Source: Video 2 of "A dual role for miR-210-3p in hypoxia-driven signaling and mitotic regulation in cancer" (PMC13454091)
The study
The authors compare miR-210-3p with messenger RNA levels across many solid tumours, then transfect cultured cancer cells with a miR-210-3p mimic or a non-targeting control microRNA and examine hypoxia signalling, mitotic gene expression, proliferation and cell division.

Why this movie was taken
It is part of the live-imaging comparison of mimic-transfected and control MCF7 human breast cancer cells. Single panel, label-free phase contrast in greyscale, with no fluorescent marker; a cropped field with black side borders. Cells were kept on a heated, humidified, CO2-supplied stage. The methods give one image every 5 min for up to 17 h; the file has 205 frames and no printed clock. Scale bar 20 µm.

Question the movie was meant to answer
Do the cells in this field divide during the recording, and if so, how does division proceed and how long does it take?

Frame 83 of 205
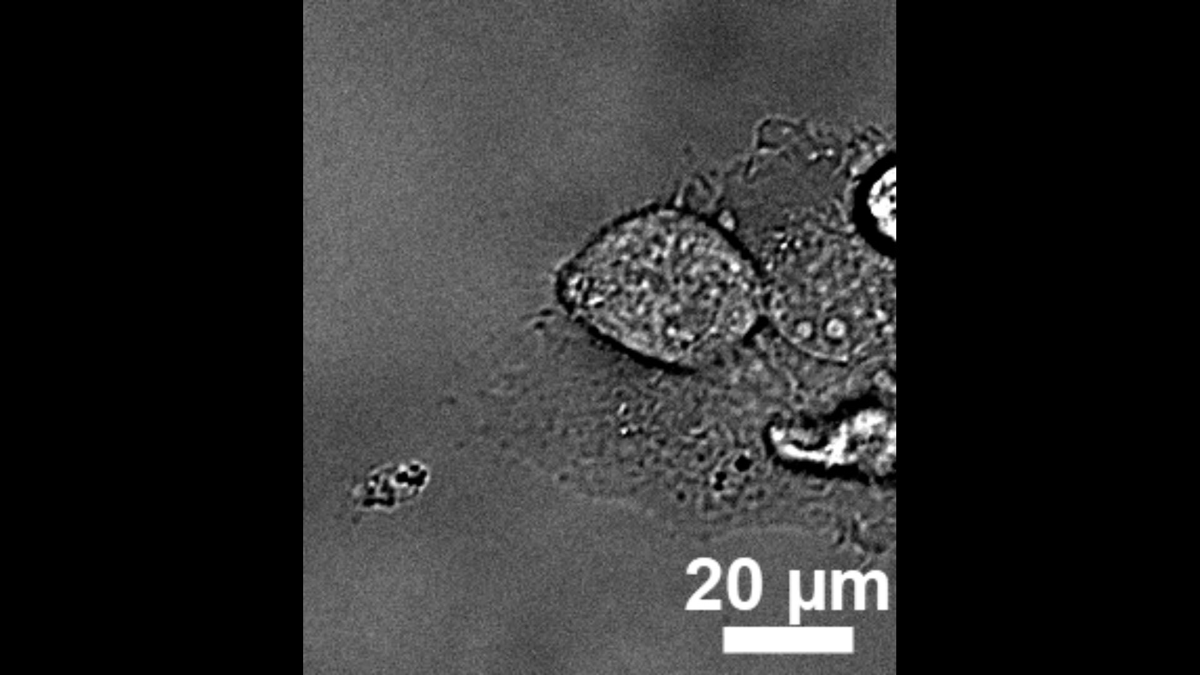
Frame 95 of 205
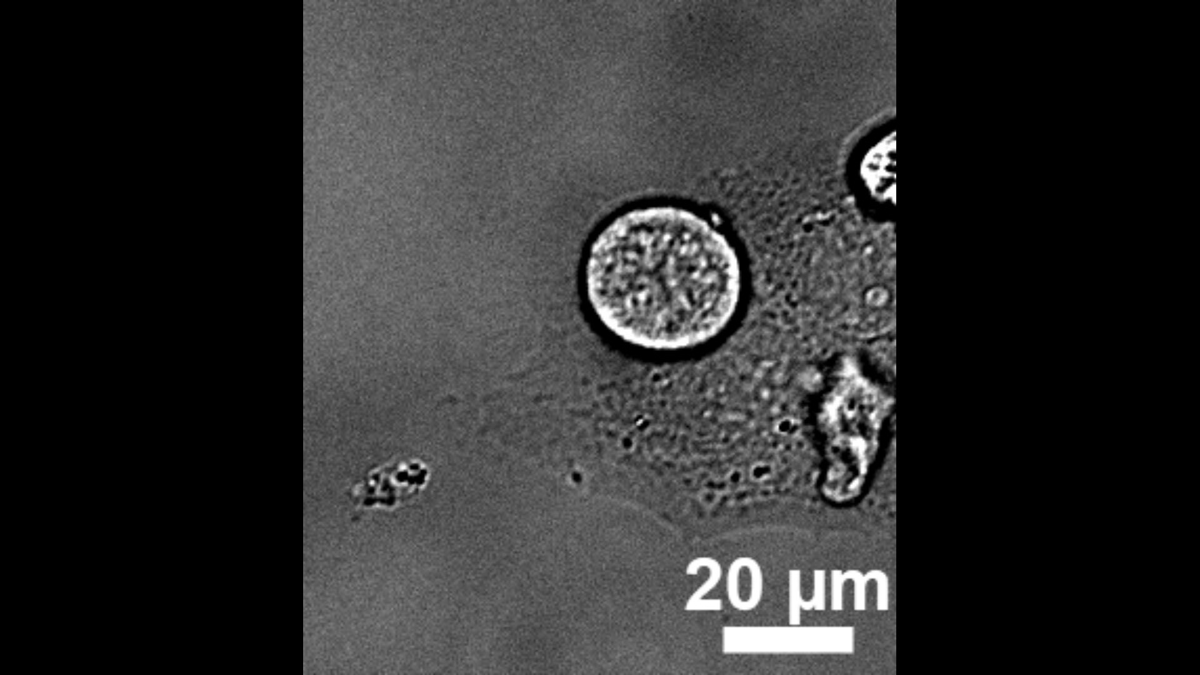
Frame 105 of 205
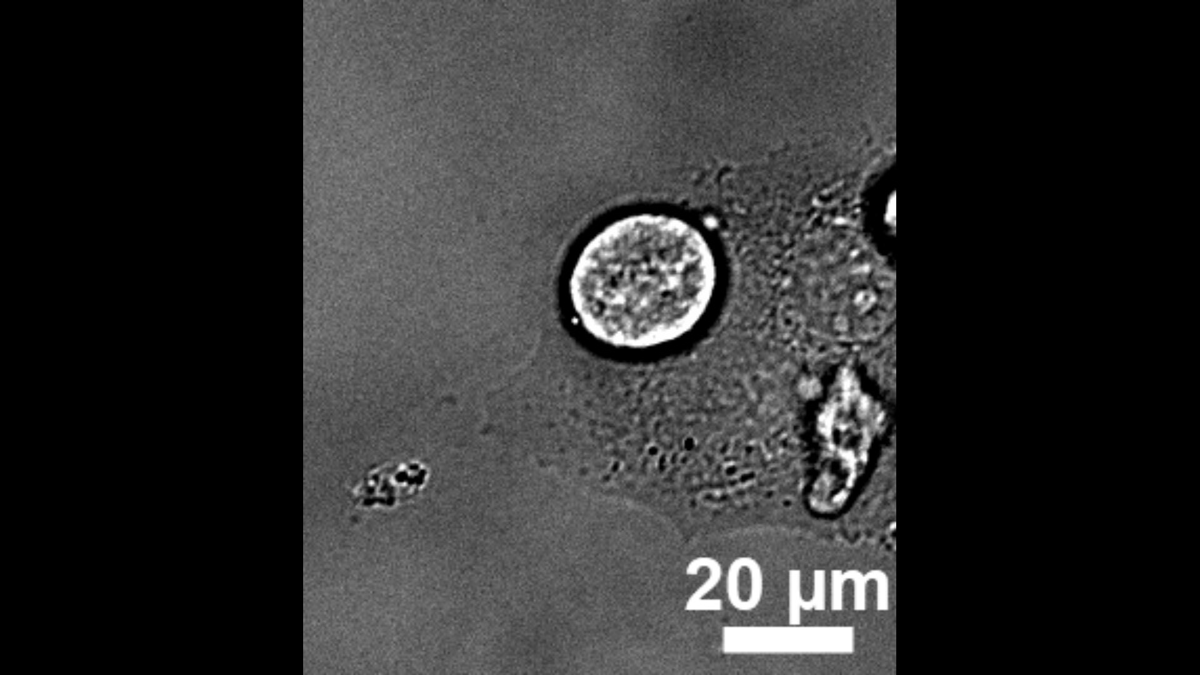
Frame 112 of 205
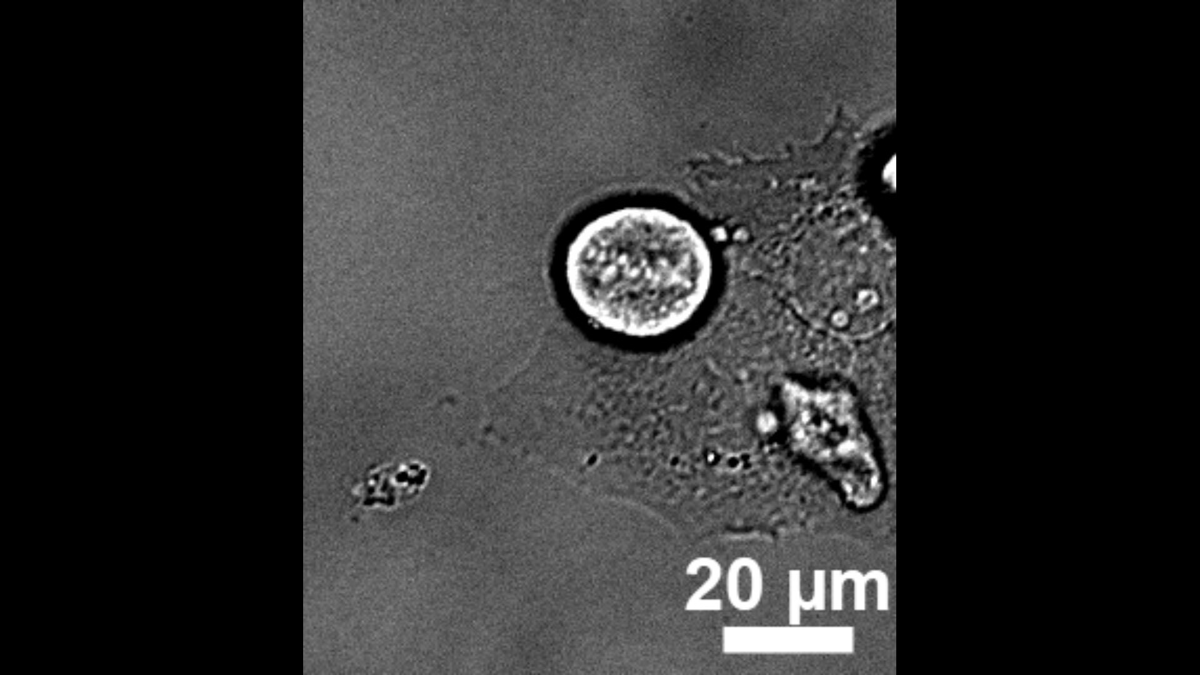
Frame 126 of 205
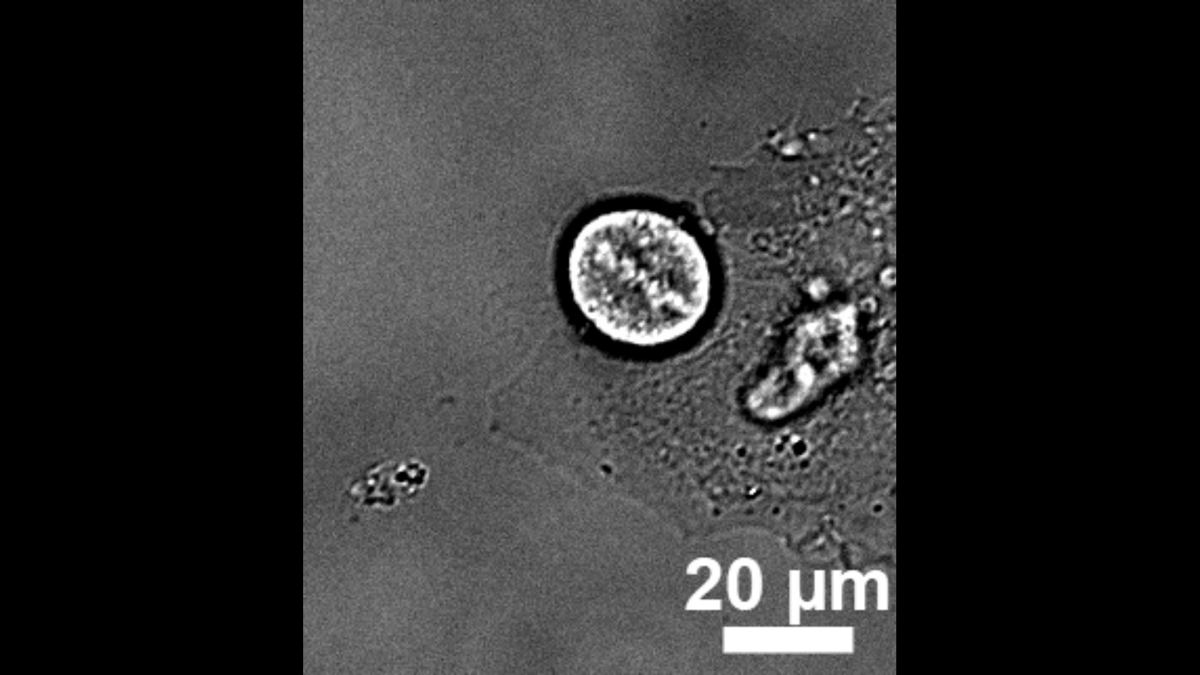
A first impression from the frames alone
Cell rounds after losing its nucleolus, then neither divides, respreads nor dies for over nine hours. Seen: the nucleolus-like body is compact at frame 65, irregular at 70 and absent by 76. The cell is lemon-shaped at 82-83 and close to a sphere by 94. It is still smooth and undivided at 205, about 9.5 h after sphere formation at the nominal 5 min per frame. Established: unperturbed mitosis usually takes around an hour, and arrested cells eventually slip out or die. Inference: this is a stable mitotic arrest, as expected if a mimic lowered a mitotic regulator. It is one cell, chromosomes are unlabelled and the treatment is not confirmed.

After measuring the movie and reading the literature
A miR-210-treated cell stuck in division for hours
One breast cancer cell rounded up as if to divide and stayed round for more than nine hours without dividing or dying, while five of five control cells split in under an hour; the source paper already reports this delay.

A cell entering mitosis normally rounds up, aligns its chromosomes and divides within about an hour. In this movie one cell can be followed from rounding to the last frame, and it never divides. The tests that would prove mitotic arrest, a chromosome or cyclin marker and a longer recording, cannot be run on this file.

What is seen. The nucleolus-like body is visible to about frame 73 and gone by 75-76. The cell pulls in its edges and is round by 88-91. From 94 to 205 its outline stays close to a circle about 23 um wide, with 4% variation in area and axis ratio never above 1.15. Brief dips in smoothness are fibres or tiny blebs at the rim. That is 9.25 h as a sphere, about 10.8 h since nucleolar loss, both lower bounds. Frames are not repeated and focus holds.

The control. In the other movie 5 of 5 scorable roundings divide in under an hour, three followed whole and two cut by the edge. That movie matches the Ct panels of Fig 7c, which supports the 5-min clock and makes the present file the mimic video.

The reading. Arrest before anaphase is likely, about 0.85, for this one cell. Cause and mechanism are untested here. A lowered regulator is not shown: the authors measure CENPE, BUB1B and FOXM1 rising, while a HeLa study found PLK1 falling after the same mimic. Against the reading, a neighbour rounded within about 25 min of this cell and left the field unscored, so a shared stress is possible.

Is it new? No. The paper reports a pronounced delay, with many mimic cells failing to complete cytokinesis in the imaging window, and cites this video. Fig 7d plots mimic durations to about 16 h.

One detail is absent from the passages I read. A plate-like band crosses the sphere from about 103 to 134, then vanishes. A fit not told the window returns the same limits. Control spheres also pass the threshold before furrowing, but in only half the frames, so the index is not specific. If the band is the metaphase plate, the cell aligned chromosomes, held them about 2.6 h and lost them, as in chromosome scattering. A plate turned face-on is not excluded. I give the scattering reading 0.3. Either way no furrow is seen, so 'cytokinesis failure' does not describe this cell.

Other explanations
1. Slippage or mitotic exit while still round, after about 135: about 0.1. For: band lost, chromosomes unlabelled. Against: no respreading and no visible nucleus or nucleoli by 205.
2. Rounding of a dying or detaching interphase cell: about 0.05. For: the neighbour rounds at the same time, and floating dead cells pass by. Against: constant area, only tiny blebs, nucleolus lost before rounding, Annexin V not raised in mimic cells (Fig 7b).
3. Stage or light stress, rather than the mimic, as cause of the arrest: about 0.15. For: near-simultaneous neighbour rounding; no second mimic movie. Against: 5 of 5 control roundings divide under the stated same imaging; flat neighbours stay healthy.
4. Splice or wrong clock: about 0.02. Against: no duplicates, smooth motion, Fig 7c timing.
5. For loss of the band only: dispersal about 0.5, plate turned face-on about 0.35, texture effect about 0.15. After 135 the centre-to-annulus ratio is 0.84-0.88, later 1.04, which does not settle it.

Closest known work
PMC13454091 (source; opened, keyword passages plus Figs 4 and 7): same result, same video. Nothing of the main finding is left as new.
PMC4861912 (opened, passages): miR-210-3p mimic lowers PLK1 in HeLa; loss of lnc-RI gives aberrant spindles and mitotic arrest; it cites He et al. 2013 (NAR) for miR-210 binding PLK1 mRNA and causing aberrant spindles and mitotic arrest. Same: miR-210 and mitotic arrest. Different: HeLa and HEK293; no single-cell MCF7 durations in the passages read. He et al. 2013 (PMC3592439) could not be opened and is known here only through that citation.
PMC3149067 (opened, passages): chromosome scattering by partial cohesion loss after extended metaphase, with long persistence in mitosis; under a CENP-E inhibitor 164 +/- 50 min (HeLa) and 362 +/- 62 min (RPE1) after envelope breakdown. Same: alignment, loss, long arrest. Different: labelled chromosomes, defined perturbations, no miR-210.
PMC3006339 (abstract only): slippage and death as competing ends of mitotic arrest.
What may be left: the band appearing and vanishing in one mimic cell.

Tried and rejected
Duplicate or spliced frames: none. Focus drift as cause of band loss: debris contrast steady. Missed furrow: near-circular trace, dips explained by fibres and small blebs at the rim. Main movie being the control: rejected, MOESM2 matches Fig 7c Ct. Fig 7c miR being this cell: rejected. Hidden long roundings among controls: checked two edge-cut cells, both divide. Neighbour in the main movie as a second arrested cell: not scorable. Plate turned face-on: not settled. Frame-level rank test for the band: discarded, frames are autocorrelated; replaced by change-point and block shuffle.

